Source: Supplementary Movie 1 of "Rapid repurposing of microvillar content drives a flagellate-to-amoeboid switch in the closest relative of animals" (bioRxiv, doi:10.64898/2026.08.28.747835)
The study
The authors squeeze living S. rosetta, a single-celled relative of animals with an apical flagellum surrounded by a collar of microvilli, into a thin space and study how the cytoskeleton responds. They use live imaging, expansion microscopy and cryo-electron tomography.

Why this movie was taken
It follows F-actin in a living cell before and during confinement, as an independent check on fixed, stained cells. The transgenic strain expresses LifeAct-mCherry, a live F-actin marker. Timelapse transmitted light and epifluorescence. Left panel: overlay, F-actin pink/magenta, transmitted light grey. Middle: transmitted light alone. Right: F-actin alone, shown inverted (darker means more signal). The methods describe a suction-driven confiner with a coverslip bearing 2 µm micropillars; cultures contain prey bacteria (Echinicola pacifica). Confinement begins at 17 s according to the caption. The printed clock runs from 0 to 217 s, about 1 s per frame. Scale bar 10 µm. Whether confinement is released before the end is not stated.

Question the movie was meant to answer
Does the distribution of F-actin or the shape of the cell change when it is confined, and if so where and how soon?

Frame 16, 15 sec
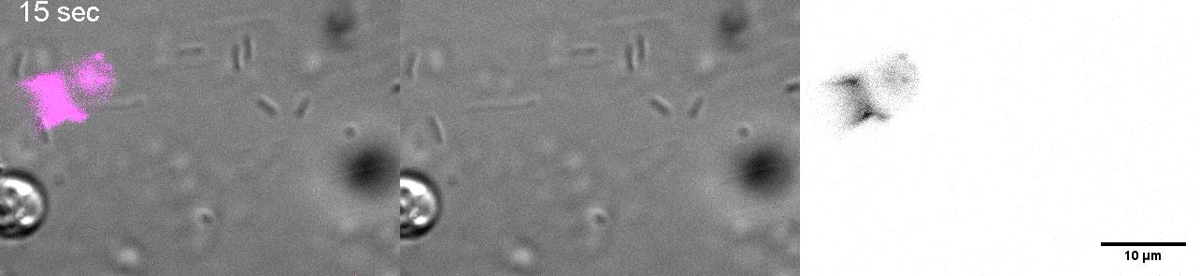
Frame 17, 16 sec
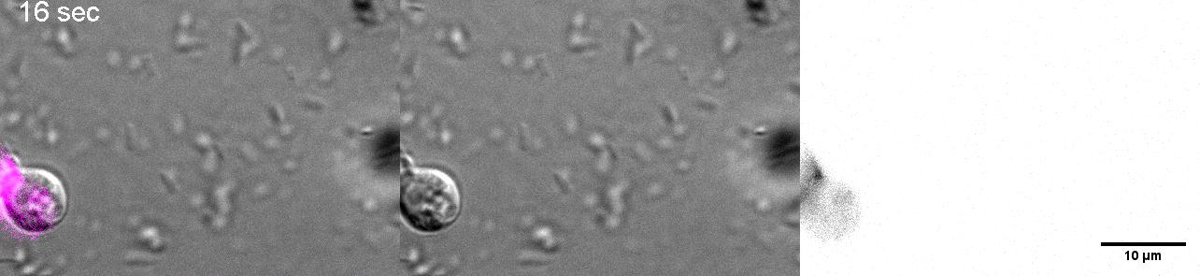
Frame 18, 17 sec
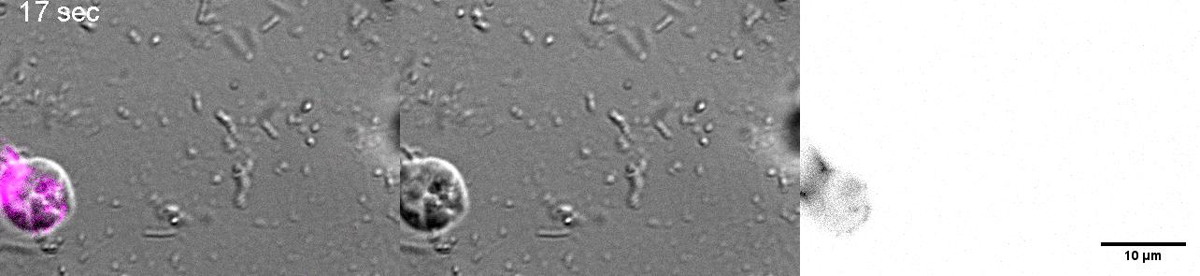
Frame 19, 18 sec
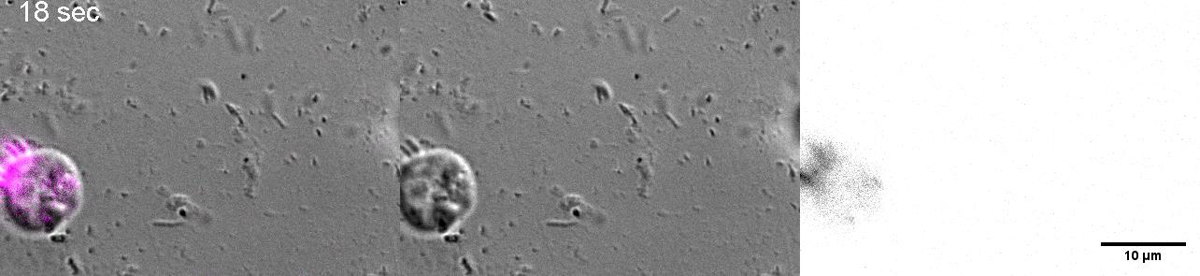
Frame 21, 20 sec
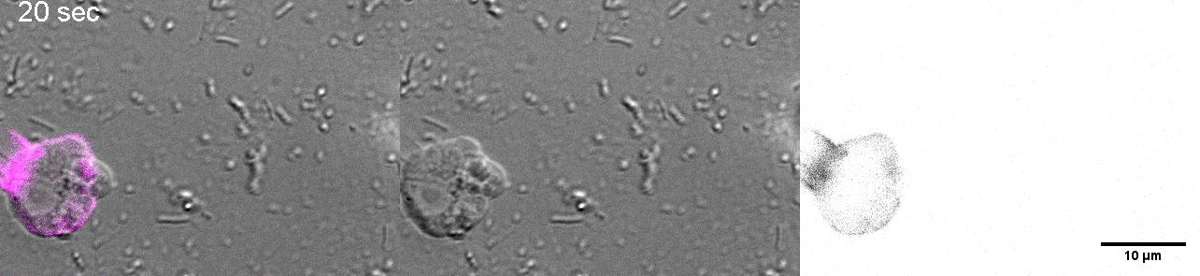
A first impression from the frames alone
An F-actin rim appears within about 3 s of confinement while the collar is still bright. Seen: the body edge is dimmer in LifeAct than the interior before confinement. A faint broken basal line appears at 17 s, frames at 18-19 s are blurred, and at 20 s a rim surrounds much of the body while the collar flanks remain strong. Inference: this is too fast for gene expression, so existing actin and regulators must respond directly, perhaps to stretch, calcium entry or membrane unfolding. Because the collar is still largely present, the first cortex need not come from it. Alternative: a sparse cortex already existed and became visible once the cell was thin and sharply focused.

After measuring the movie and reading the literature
Squeezed cell gains an actin rim within seconds
When this single-celled relative of animals is squeezed, a thin actin layer appears at the edge of its body within about three seconds while its actin-rich collar still looks bright (2 of the 3 squeezed cells examined), which the source paper itself reports.

A free-swimming Salpingoeca rosetta keeps most F-actin in its collar. Is the rim seen after squeezing new, and is it independent of the collar?

The tests that would settle this are missing: no stack, free fluorophore, inhibitor or actin tracer accompanies this cell. What can be counted is 2 of 3 confined LifeAct cells with an immediate rim beside a bright collar: this one, measured, and one of two in Movie 2, by eye. The third cell took roughly 25-40 s.

In this cell the rim is real. Away from the collar, LifeAct at the body edge is equal to or below the signal just inside it until 19 s and about twice it at 20-25 s. Total signal is steady, saturation is negligible, and the rise survives a generous offset correction. Two frames at 18-19 s are defocused, and blurring the 20 s frame by half a micrometre erases its rim. Those frames are therefore uninformative: the rim arose between 17 and 20 s, and the caption's 19 s cannot be verified.

Could flattening reveal an old cortex? A blurred model with a fixed shell share predicts a rise of at most about 0.17 in edge ratio, far below that seen. However, the model also fails to reach the later ratio, topping out at 1.49, so clipping or an edge belt must contribute. The sharp 17 s frame lacks a rim. The paper's frozen cells and tomograms argue more strongly that flagellates nearly lack cortical actin. I leave about 20% for this rival.

A bright collar does not show that the rim came from elsewhere. The collar side holds several times the body's signal, so a loss of about a sixth would suffice. But neither is an immediate collar contribution shown. In Movie 2 the loss by 21-23 s runs from -3.8k to -0.2k depending on the box; only by 32-35 s is it robust, at 9.5-13.7k. Shaved cells that form no cortex favour the collar. Origin in the first seconds is open.

Ionomycin in Movie 6 gives a patchy edge that my metric does not score as a full rim; the calcium-sensor movie is too dim to serve as a control.

The caption, text and Figs 1-5 already report fast cortex formation, its coexistence with microvilli, a calcium trigger and independence from gene regulation. What remains is a small timing note: in this cell, and by eye in one other, the rim precedes most visible collar loss, whereas the Discussion puts retraction first. It is a sound confirmation and not a new finding.

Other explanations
(a) Sparse pre-existing cortex revealed by flattening and refocus, about 20%. For: focus jumps exactly here; a blur of 0.48 µm hides the rim, so pre-confinement frames must be well focused on the body, not only on the collar; SIM and U-ExM flagellates have peripheral dots. Against: sharp collar flanks and no rim at 17 s; the model; published high-pressure-frozen cells and tomograms with near-absent cortical actin. (b) The first rim comes from body actin and not the collar (the reader's inference), about 25%, overlapping the best explanation. For: collar bright; far-side rim; no robust early collar loss in Movie 2. Against: collar is large enough that a small loss suffices; shaved survivors form no cortex (Fig. 3H-J), though few survive and shaving may do other harm. (c) More membrane seen edge-on, 5%: a KRas membrane marker gives a flat linescan in a confined cell (Fig. 3F), but by confocal after bleaching. (d) Scaling, bleaching, splice, <3%.

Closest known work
Nearest: the source preprint (read in part): same movie, same result; nothing left as new except the timing note. PMC7895527 (opened at matching passages): same species, LifeAct strain and confinement; protrusions within seconds, microvilli persist and then resorb over minutes; but it labels a cortex already in the flagellate, so no new formation. PMC5140269 (opened at matching passages): calcium reorganises actin within seconds in mammalian cells, but the cortex is lost and ER actin gained. PMC4598863 (not opened, abstract only): formin-derived rear cortex in confined Dictyostelium; no flagellate switch.

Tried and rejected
Discarded: first radial profiles with wrong pre-confinement centres and with an edge threshold that missed a rim plain to the eye; a check finds it. A gain-2 view erased the inverted signal. 'm2 bar 400' in a check is a mis-detected panel edge; Movie 2 was boxed instead because the scale bar overlaps the cell. My first claim that Movie 2 collar loss and body gain keep pace from the first seconds was withdrawn: it rested on defocused baseline frames, depends on the box against sharp ones, and the body box also dips to 31.1k at 44 s. Movie 6 did not confirm a full rim. Focus depth could not be recovered.

